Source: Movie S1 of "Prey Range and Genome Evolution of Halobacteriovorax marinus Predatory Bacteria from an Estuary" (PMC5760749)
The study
The authors isolated a saltwater-adapted predatory bacterium, Halobacteriovorax marinus strain BE01, from a Rhode Island estuary using a Vibrio strain from the same site as prey. They test which Gram-negative bacteria it can attack and compare its genome with that of the type strain, SJ.

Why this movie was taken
It is part of the basic microscopic description of the new isolate. BE01 is mixed with Escherichia coli ML35, a strain commonly used as prey in studies of the related predator Bdellovibrio. It is filmed live by phase-contrast microscopy at 1,000×, in a single panel. There is no fluorescent marker or stain; cells appear dark on a grey-brown background. The paper's matching still image identifies the small cells as BE01 and the larger cells as E. coli. Frame interval, total real duration and pixel size are not stated, and the frames shown have no clock or scale bar. About half of the stored frames are duplicates.

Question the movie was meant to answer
What do BE01 cells look like, how do they behave, and how, if at all, do they interact with the E. coli cells?

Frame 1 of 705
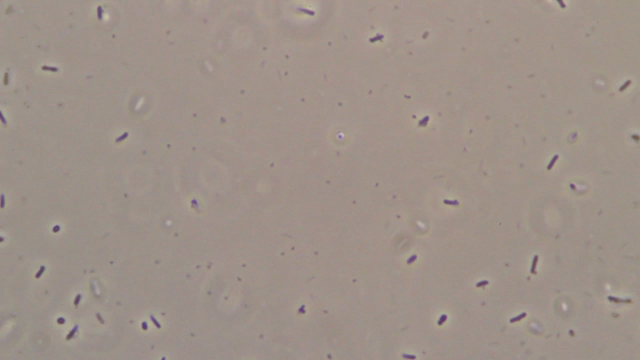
Two Gram-negative bacteria share this liquid: the small predator BE01 and *E. coli* ML35, its potential prey. In related *Halobacteriovorax* and *Bdellovibrio* strains, a free attack-phase cell does not divide. It swims fast on a polar flagellum, collides with prey and attaches reversibly, then irreversibly. It next enters the periplasm, between the outer and inner membranes. There it digests the host and grows as a filament, while the prey often rounds into a "bdelloplast"; the filament then divides and its progeny burst out. The movie asks how much of this BE01 does with *E. coli*.

At this moment predators greatly outnumber prey, and most are free: tiny cells, many only dots or short commas, lie scattered between the much larger, dense *E. coli* rods. Most rods keep their shape and phase-dark contents, so widespread lysis is not evident. Several carry small bumps at an end or side, such as the irregular cell with another small cell close by; these are probably BE01 in contact, though chance overlap would look the same. A few short, round dark bodies could be bdelloplasts, but also rods seen end-on. Pale, haloed cells are mostly out of focus rather than emptied. Swimming and firm attachment can be judged only from later frames.

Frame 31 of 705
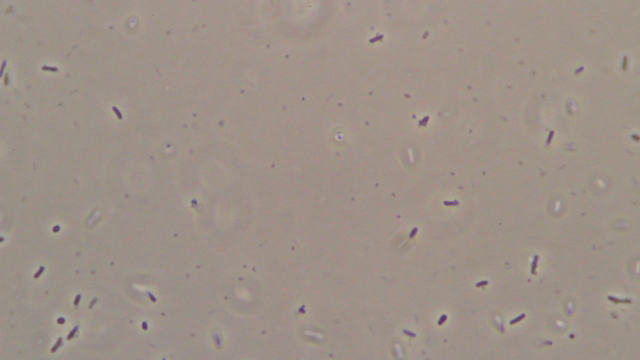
BE01 is probably in attack phase here, with many cells free and swimming. Much of the scatter of small cells is rearranged from one sampled moment to the next, even when the neighbouring *E. coli* barely shift, and some appear as faint streaks, as a fast swimmer would during one exposure. Individuals cannot be followed across these gaps. Other small dots hold their place, so some BE01 are probably stuck to the glass or not swimming.

The *E. coli* displacement looks mostly passive. Several suspended rods shift the same way by a similar distance, largely in one brief step, while some pale, out-of-focus cells shift farther; fluid flow explains this better than swimming. Afterward, suspended rods slowly turn back and forth, consistent with Brownian rotation.

Anchored rods stay put, and the irregular cell keeps its small neighbour, which favours a lasting association there, though both could simply be stuck to the glass. The round bodies also persist unchanged, leaving bdelloplasts unproven. No entry, rounding or lysis is visible.

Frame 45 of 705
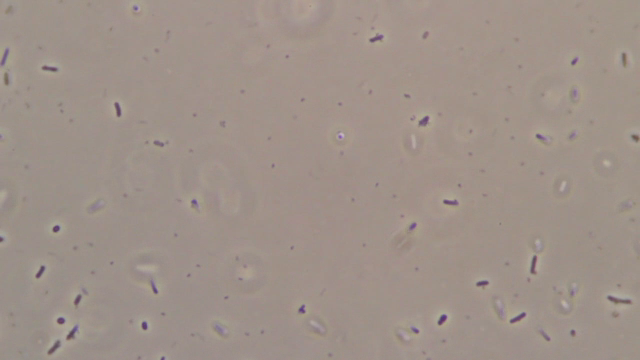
Suspended *E. coli* are still mostly being turned by Brownian motion, and one turn shows a floating cell beside a resting BE01. Left of centre, a pale cell overlapping a small dark dot tips into the focal plane and shows itself as a short rod, with the BE01-sized cell at or near its end. The small cell was already at this spot before the rod turned, and shifts by less than its own length as the rod swings. It is therefore probably held by the glass rather than riding on the rod, and the pairing may be a brief contact or simple overlap.

Other rods seem to lengthen, shorten or fade as they tilt, so these are not signs of growth or lysis. The irregular cell's small neighbour is now fainter, looks like two small cells rather than one, and is not clearly touching, which weakens the case for firm attachment there.

Many BE01 keep rearranging among stationary ones, consistent with continued swimming. The anchored round bodies are unchanged, and no entry or rounding is visible.

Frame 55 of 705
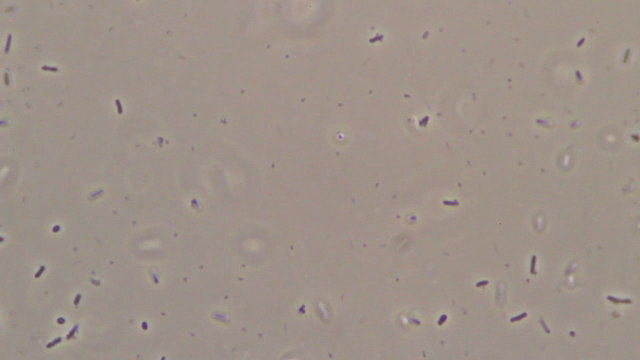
The floating body beside the resting BE01 is now turning much faster than the *E. coli* around it. Left of centre, it swings from nearly flat through a bent V to a short, foreshortened shape. A stiff single rod would not bend this way, so it may be two joined cells: a pair of BE01, or a predator on small prey. Brownian motion or a swimming partner could turn it. The small cell at its end hardly moves while the body swings, so it remains a fixed neighbour. The body also makes little headway while drifting rods advance about half their length; brief sticking or slower flow near the glass would explain this.

Most other suspended *E. coli* drift the same way with slow turning, so flow and Brownian motion still suffice. One pale rod slides across the irregular anchored cell and its small neighbours, probably at another depth. Nearer the lower left, a curved body larger than a free BE01 moves across the flow and slightly against it. That path cannot be drift, so it is being propelled, by its own swimming or by an attached swimmer. The round bodies are unchanged, and no entry or lysis is visible.

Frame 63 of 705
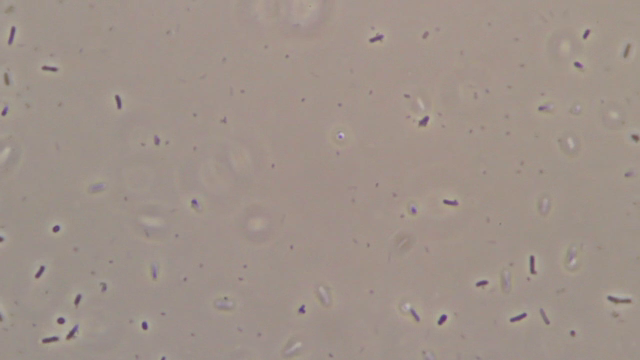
Flow is now bringing suspended *E. coli* close to BE01 cells, but no attack is evident. Near the lower left, a pale rod drifts toward a small cell that holds its position, until the cell appears to touch its upper edge. The prey's movement, not a strike by the predator, closes the gap. The small cell is probably stuck to the glass, and the two may simply overlap at different depths.

The small cell beside the fast-turning body likewise stays in place, with a narrow gap, as that body flips. At the irregular cell, the two small neighbours separate as the pale rod clears them: one stays close and faint, the other shifts outward, so neither looks firmly attached.

The curved body also tumbles, from bar to compact shape to hook, and still moves across and slightly against the flow, so it is not just drifting. Nearly as large as a short *E. coli* rod, it may be joined BE01, a predator driving small prey, or a motile curved cell.

Elsewhere, faint streaks and rearranged small cells fit continued swimming by free BE01. Anchored rods and round bodies are unchanged, with no entry, rounding or lysis visible.

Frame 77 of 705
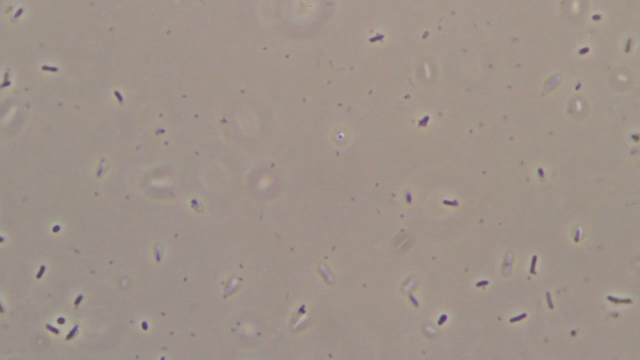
Flow and Brownian turning still explain how most *E. coli* and BE01 meet, and the closest pairings so far are coming apart. Left of centre, the fast-turning body keeps flipping and drifts away while its two small neighbours hold their places for most of the interval; only one is clearly still there at the end. That makes attachment to either unlikely. At the irregular cell, the outer of its two small neighbours moves off and is lost, leaving one faint cell close by. Near the lower left, the pale rod tilts and slides past the small cell that had seemed to touch its upper edge, which fits overlap at different depths better than binding.

The tumbling curved body is the exception to passive drift: it continues across the flow, then leaves the focal plane as a pale, haloed body.

Another pale rod is carried up against a small, anchored dark cell near the bottom, by the rod's own drift. Several tilted rods now have one dark end and one pale end; a pole tipped into focus could mimic an attached predator.

Free BE01 keep rearranging, but the anchored rods and round bodies are unchanged, with no entry or lysis visible.

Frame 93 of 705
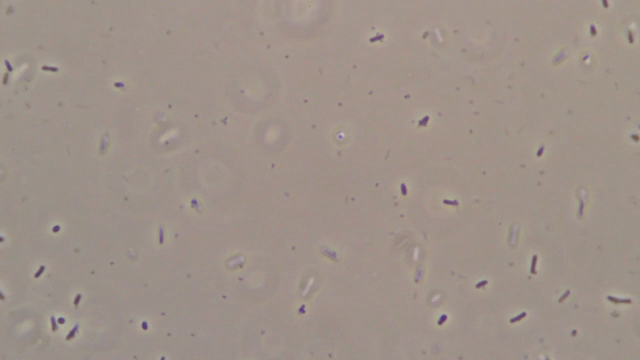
Flow keeps carrying *E. coli* past BE01 cells that hold their positions, so the close pairings again look like passing overlaps rather than captures. Left of centre, the pale tilted rod drifts along two small stationary cells, briefly lying against both, then moves on and is not slowed or kept by either. A strongly defocused cell likewise slides past a fixed small dot. Near the bottom, the pale rod that had come up against the anchored dark cell crosses it and separates, so that was not a bond.

Turning rods also support two earlier cautions. One with a dark end and a pale end levels into an evenly dark, thin rod, so its dark end was probably a pole in focus, not a predator. On the right, another rod looks round when end-on, then becomes a rod again, so a round outline alone is not a bdelloplast.

The anchored round bodies stay round, which leaves them ambiguous. Some small cells still rearrange, but entry and lysis are not visible.

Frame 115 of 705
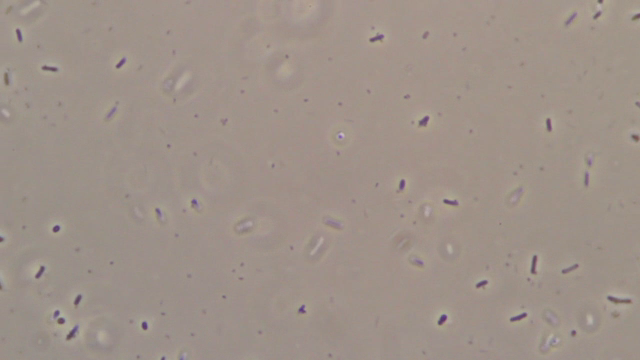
Some *E. coli* now lag well behind the stream: two rods creep by half a rod length or less while suspended rods around them advance a rod length or more. One turns from upright to tilted, and a BE01-sized cell comes to lie at its lower pole. The other keeps a dark end with a paler body trailing off, as a rod tilted out of focus would. Both may be slowed by the nearby glass or briefly caught on it, but neither is fully fixed.

In the lower-left group, a rod beside a round body shifts and shortens against it. The shift suggests tilting rather than rounding into a bdelloplast, and the round body itself is unchanged.

BE01 contacts remain brief or apparent. Left of centre, the defocused rod leaves one small cell behind in place. A second, which had been stationary, moves about two of its own lengths at the edge of the fast-turning body, now out of focus and drifting beside that rod. It then drops behind and is lost, as a brief tow or a passing swimmer would. Elsewhere small cells come and go, consistent with swimming, and a few pass near a stationary three-part cluster, probably of BE01, without clearly joining it. No entry or lysis is visible.

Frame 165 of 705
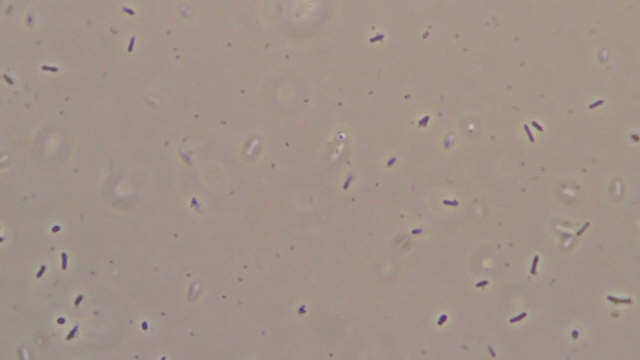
Passing flow has settled one ambiguous contact. In the lower-left group, the cell that had shortened against a round body levels into a full-length *E. coli* rod and drifts off. It had tilted rather than rounded into a bdelloplast, as suspected. The round body it left stays unchanged.

In the upper right, another *E. coli* leaves the stream: a rod that had been drifting stops advancing early in the interval, then only turns and edges sideways. It has probably caught on the glass. No separate BE01 is seen on it, so prey can be held here without a predator.

Suspended *E. coli* still move together, but a pale, out-of-focus pair or cluster on the right travels two to three times faster than the in-focus rod ahead, and catches up until they appear to touch. Slower flow near the glass could explain this, so the meeting needs no attraction.

The best remaining BE01 candidates are small cells beside two anchored rods at lower right, which keep their places throughout. Shared attachment to the glass explains this as well as predation. Free BE01 still rearrange, consistent with swimming, but no entry or lysis is visible.

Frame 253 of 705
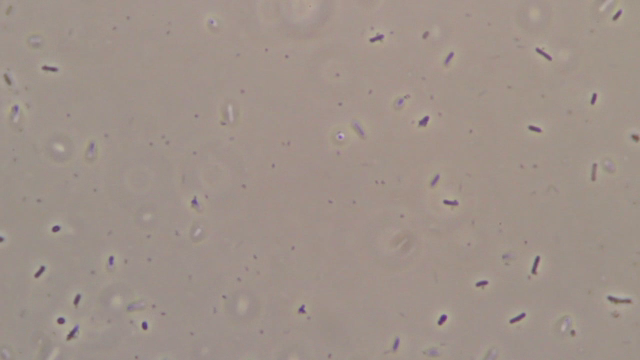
Contacts between *E. coli* cells prove as transient as those with BE01. On the right, the pale, out-of-focus pair passes the in-focus rod it had caught, resolves into separate cells and leaves the rod behind; they had overlapped at different depths. In the upper right, two neighbouring rods meet in a V, then part: the shorter, which had already dropped out of the stream, holds its place and is probably stuck to the glass, while the longer drifts on. Another rod passes beside an anchored rod without being held.

At lower right, a drifting cell crosses a short, dark body and moves on, leaving that body in place, so that pairing was overlap rather than attachment. The body left behind is darker and broader than a free BE01, so it could be a short *E. coli* or a rod seen nearly end-on. The small cells beside the two anchored rods nearby still persist, which fits attachment to prey or to the glass.

Other BE01 keep rearranging, and a few hold still, but the anchored round bodies on the left have not changed. Entry, rounding and lysis remain unseen.

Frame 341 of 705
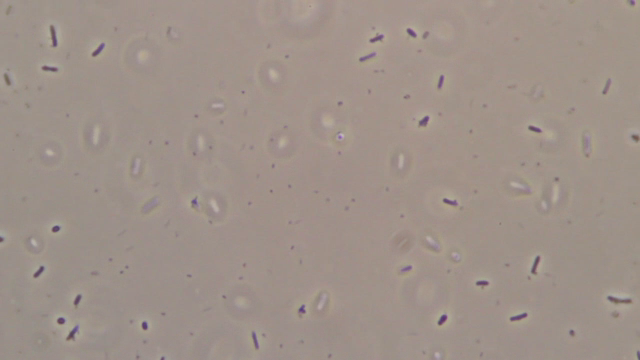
*E. coli* is again drifting past and turning among BE01 cells, and two rods at upper left show how turning can mimic an effect of predation. Each goes from a tilted rod with one dark end to a compact body with a dark centre, nearly end-on, then levels into a full, dark rod. That reversible change is rotation, not rounding into a bdelloplast. The longer rod also passes the anchored rod without being held. The stationary, bright-ringed cell near the centre could likewise be a rod standing on one pole.

Near top centre, a pale rod that began beside two small, BE01-sized bodies drifts away, leaving them in place, so they were not firmly attached to it. It then slows more than a nearby rod as it nears another small stationary body. Drag from the glass could explain this; no contact is clear.

Other BE01 rearrange, consistent with swimming. The small cells beside the lower-right rods and the round bodies persist, with no visible entry or lysis.

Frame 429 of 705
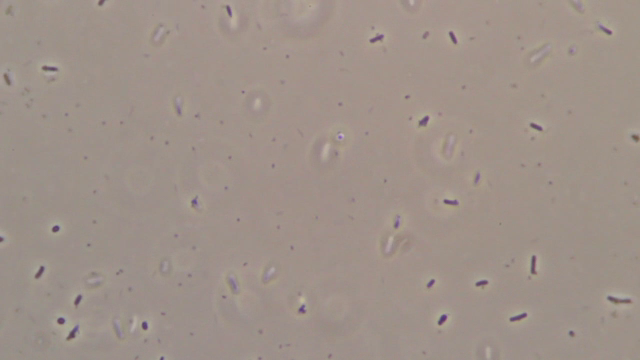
Flow carries *E. coli* past anchored cells without capture, apart from a brief pause partway through when suspended rods almost stop and even edge back, then move off together again. A shared stop and start marks fluid flow, not swimming. Right of centre, two tilted rods each cross or brush an anchored rod and then move on, so they probably overlapped at different depths. Beside the lower one, a short cell tips into a dark centre with a bright ring, then becomes a short rod again as it drifts off. Rotation produces that outline reversibly, with no bdelloplast needed. The stationary, bright-ringed body near the centre looks similar but does not tilt, so it may be a fixed particle rather than a rod on end.

In the lower middle, a dark rod pales as it drifts, most likely leaving the focal plane rather than losing its contents through lysis.

At lower right, an anchored rod swings upright about its lower pole, near its persistent small neighbour. That pole is probably stuck to the glass; a BE01 attached there is possible but unproven. Other BE01 rearrange, consistent with swimming, while the anchored round bodies stay unchanged and no entry is visible.

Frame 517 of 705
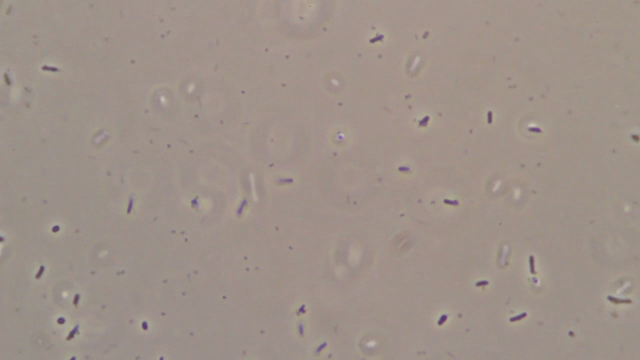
Flow continues to bring *E. coli* into apparent contact with one another and with BE01, and tilting still mimics predation. Near the centre, a drifting rod foreshortens until only a dark pole and pale body show, then levels out again at full length. A long, out-of-focus rod overtakes it and passes without carrying it along, as expected if the two lie at different depths in a flow that slows near the glass.

At lower right, the anchored rod keeps rocking about its lower pole, which fits a polar tether. The compact body now at that pole is not a newly attached predator: it is probably an *E. coli* that drifted past a neighbouring anchored rod and tipped nearly end-on.

A thin, curved, BE01-sized cell has come up beneath the three-part cluster and stays beside it, against the flow, as a cell held by one end or by its flagellum might. An *E. coli* rod has just drifted up beneath the same cluster; binding cannot yet be judged.

Many other BE01 have rearranged, consistent with swimming. The round bodies remain unchanged, with no visible entry or lysis.

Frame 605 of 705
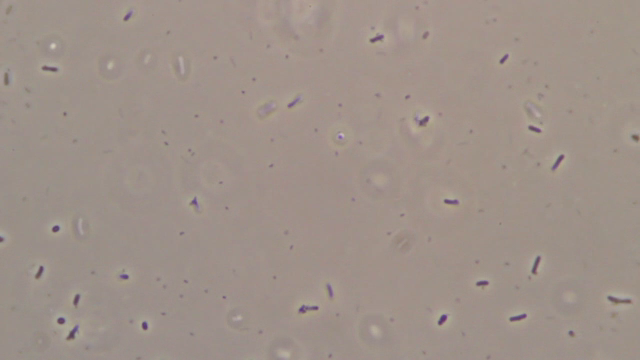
One *E. coli* is now being held, the most persistent contact so far. The rod that had drifted beneath the three-part cluster moves up past it, then swings about a rod length back against the flow before ending level, with one pole against the cluster. A second rod below drifts steadily past meanwhile, so slow drift alone cannot explain the first. Something holds it: the cluster, which is probably made of BE01, or sticky glass beside it. The curved BE01-sized cell also stays, swinging from beneath the cluster round its far side to the top, like a tethered cell swept by flow, and ends beside the rod's near pole. The rod keeps its dark contents, with no entry or rounding.

Late in the interval another rod lodges against the irregular anchored cell in the upper centre. At lower right, the compact body at the anchored rod's pole slides along that rod, levels into a full-length *E. coli* and leaves, confirming a passing, tilted cell. Near the centre, two drifting rods draw closer without touching; one passes through a ringed outline before lengthening again. Free BE01 rearrange, consistent with swimming, while the round bodies remain unchanged and no lysis is visible.

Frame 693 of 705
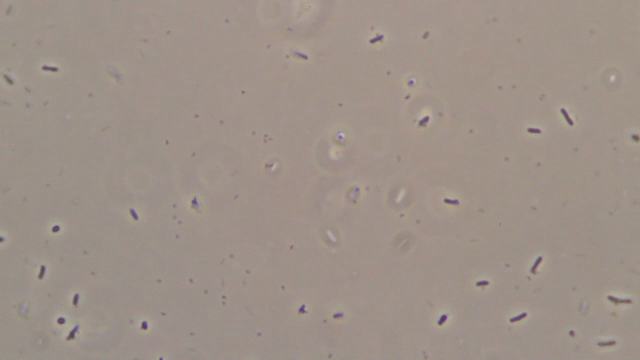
One *E. coli* now makes the closest contact with a possible predator, and then loses it. As the curved BE01-sized cell reaches the near pole of the rod at the three-part cluster, that pole carries a small knob. The knob stays while the rod turns away from the cluster; then a BE01-sized cell separates from it and trails behind as the rod tips end-on and drifts off. This fits brief, reversible contact, as *Bdellovibrio* makes while testing prey (PMC4237445). The two could also merely have overlapped, and the knob need not be the same small cell.

At the irregular anchored cell in the upper centre, a short rod stays against one side, turning through several positions although the flow continues, then parts and ends above it as a ringed, end-on body. On the right, a longer rod swings past an anchored rod without binding.

Two pale bodies near the centre now seem to carry a small predator, but those BE01-sized cells were already in place before the bodies drifted onto them. A few small cells have just appeared close together nearby, probably swimmers.

The round bodies and intact dark rods persist. Contact is now likely, but firm attachment, entry and lysis are not seen; that does not rule out predation over longer times.

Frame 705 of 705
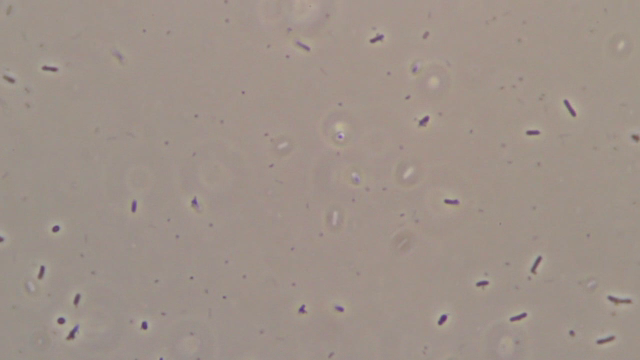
Both pale *E. coli* that seemed to carry a predator now drift off without one. The left rod slides away as its BE01-sized companion stays put. The other turns and moves off while the small cell beneath it also holds its place. Neither was a firm attachment.

The bright-ringed body stays fixed as an out-of-focus cell passes across it, so the two probably lie at different depths. The ringed body in the upper centre lengthens into a tilted rod as it leaves, again showing rotation.

Most of the small cells grouped near the left rod have gone within a few frames, so they had only paused there or swum past. Thin streaks between them fit fast-swimming BE01.

The anchored round bodies end unchanged. The movie supports small, motile BE01 cells meeting *E. coli* mainly through passing contacts, a few of which held briefly, but shows no entry, rounding or lysis. Encounter alone does not show predation, and a longer recording would be needed to test it.

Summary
The predator BE01 is known from related strains to swim freely, hit prey, attach, enter the periplasm and grow there. This movie shows mainly the search stage; times are frame numbers because real duration is unknown. From frame 1, many small BE01 cells lie among larger, dark *E. coli* rods. Many rearrange between frames or leave faint streaks, consistent with fast swimming, while roughly 60% of the clearly visible small cells are still in place 20 frames later. Suspended *E. coli* move mostly passively, turning by Brownian motion in a shared stream that pauses near frames 17–33 and 389–401. One curved body instead crosses the stream and briefly moves against it (frames 49–71), so it is propelled. Most apparent pairings came apart, but some *E. coli* were held against the flow: one beside a three-part cluster (about frames 530–620), one at the irregular cell (about 589–650), and one on the glass from about frame 130 to the end. Tilting rods repeatedly looked short, pale or ringed, then recovered. Anchored rods and round bodies stayed dark and essentially unchanged from frame 1 to 705.

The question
The movie answers this partly. It shows BE01 as dots or short commas, about a quarter the length of a typical *E. coli* rod, with many probably swimming and others stationary. Detailed shape and most swimming paths are not resolved. BE01 comes close to *E. coli*, but passing overlaps explain most meetings (frames 77, 93, 253, 705). The closest encounter is a BE01-sized cell apparently on a rod's pole near frames 603–623, which then separates. Small cells beside anchored lower-right rods persist throughout, and one of those rods rocks about its lower pole, yet shared attachment to the glass fits equally well. I saw no lasting attachment to a free rod, entry, rounding or lysis. This neither demonstrates predation nor excludes it over a longer period.

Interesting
1. Some BE01-sized cells stay put while others rearrange. This could reflect surface adhesion, a non-swimming state or dead cells. I am fairly sure of the difference, not its cause. High-speed tracking with a viability stain, on coated and uncoated glass, would test it.

2. A BE01-sized cell swings around the three-part cluster for about 100 frames (497–603), seems to move onto the pole of the *E. coli* held there, then parts from it by frame 631. *Bdellovibrio* attaches reversibly to prey before committing (PMC4237445), so this may be such a test. I am fairly sure of the swinging and the separation, less sure that it is one cell or truly bound. Differently labelled predator and prey under gentle flow, with a prey-only control, could separate attachment from shared sticking.

3. Dark, round bodies at lower left persist unchanged from frame 1 to 705. They look about a third wider than the rods, and drifting rods seen end-on here often look ringed instead, so simple end-on rods seem less likely. They could be bdelloplasts formed before filming or naturally short *E. coli*. I am sure they persist, but unsure what they are. A labelled-predator time-lapse from mixing until possible progeny release, plus optical sections and prey-only controls, would distinguish these.

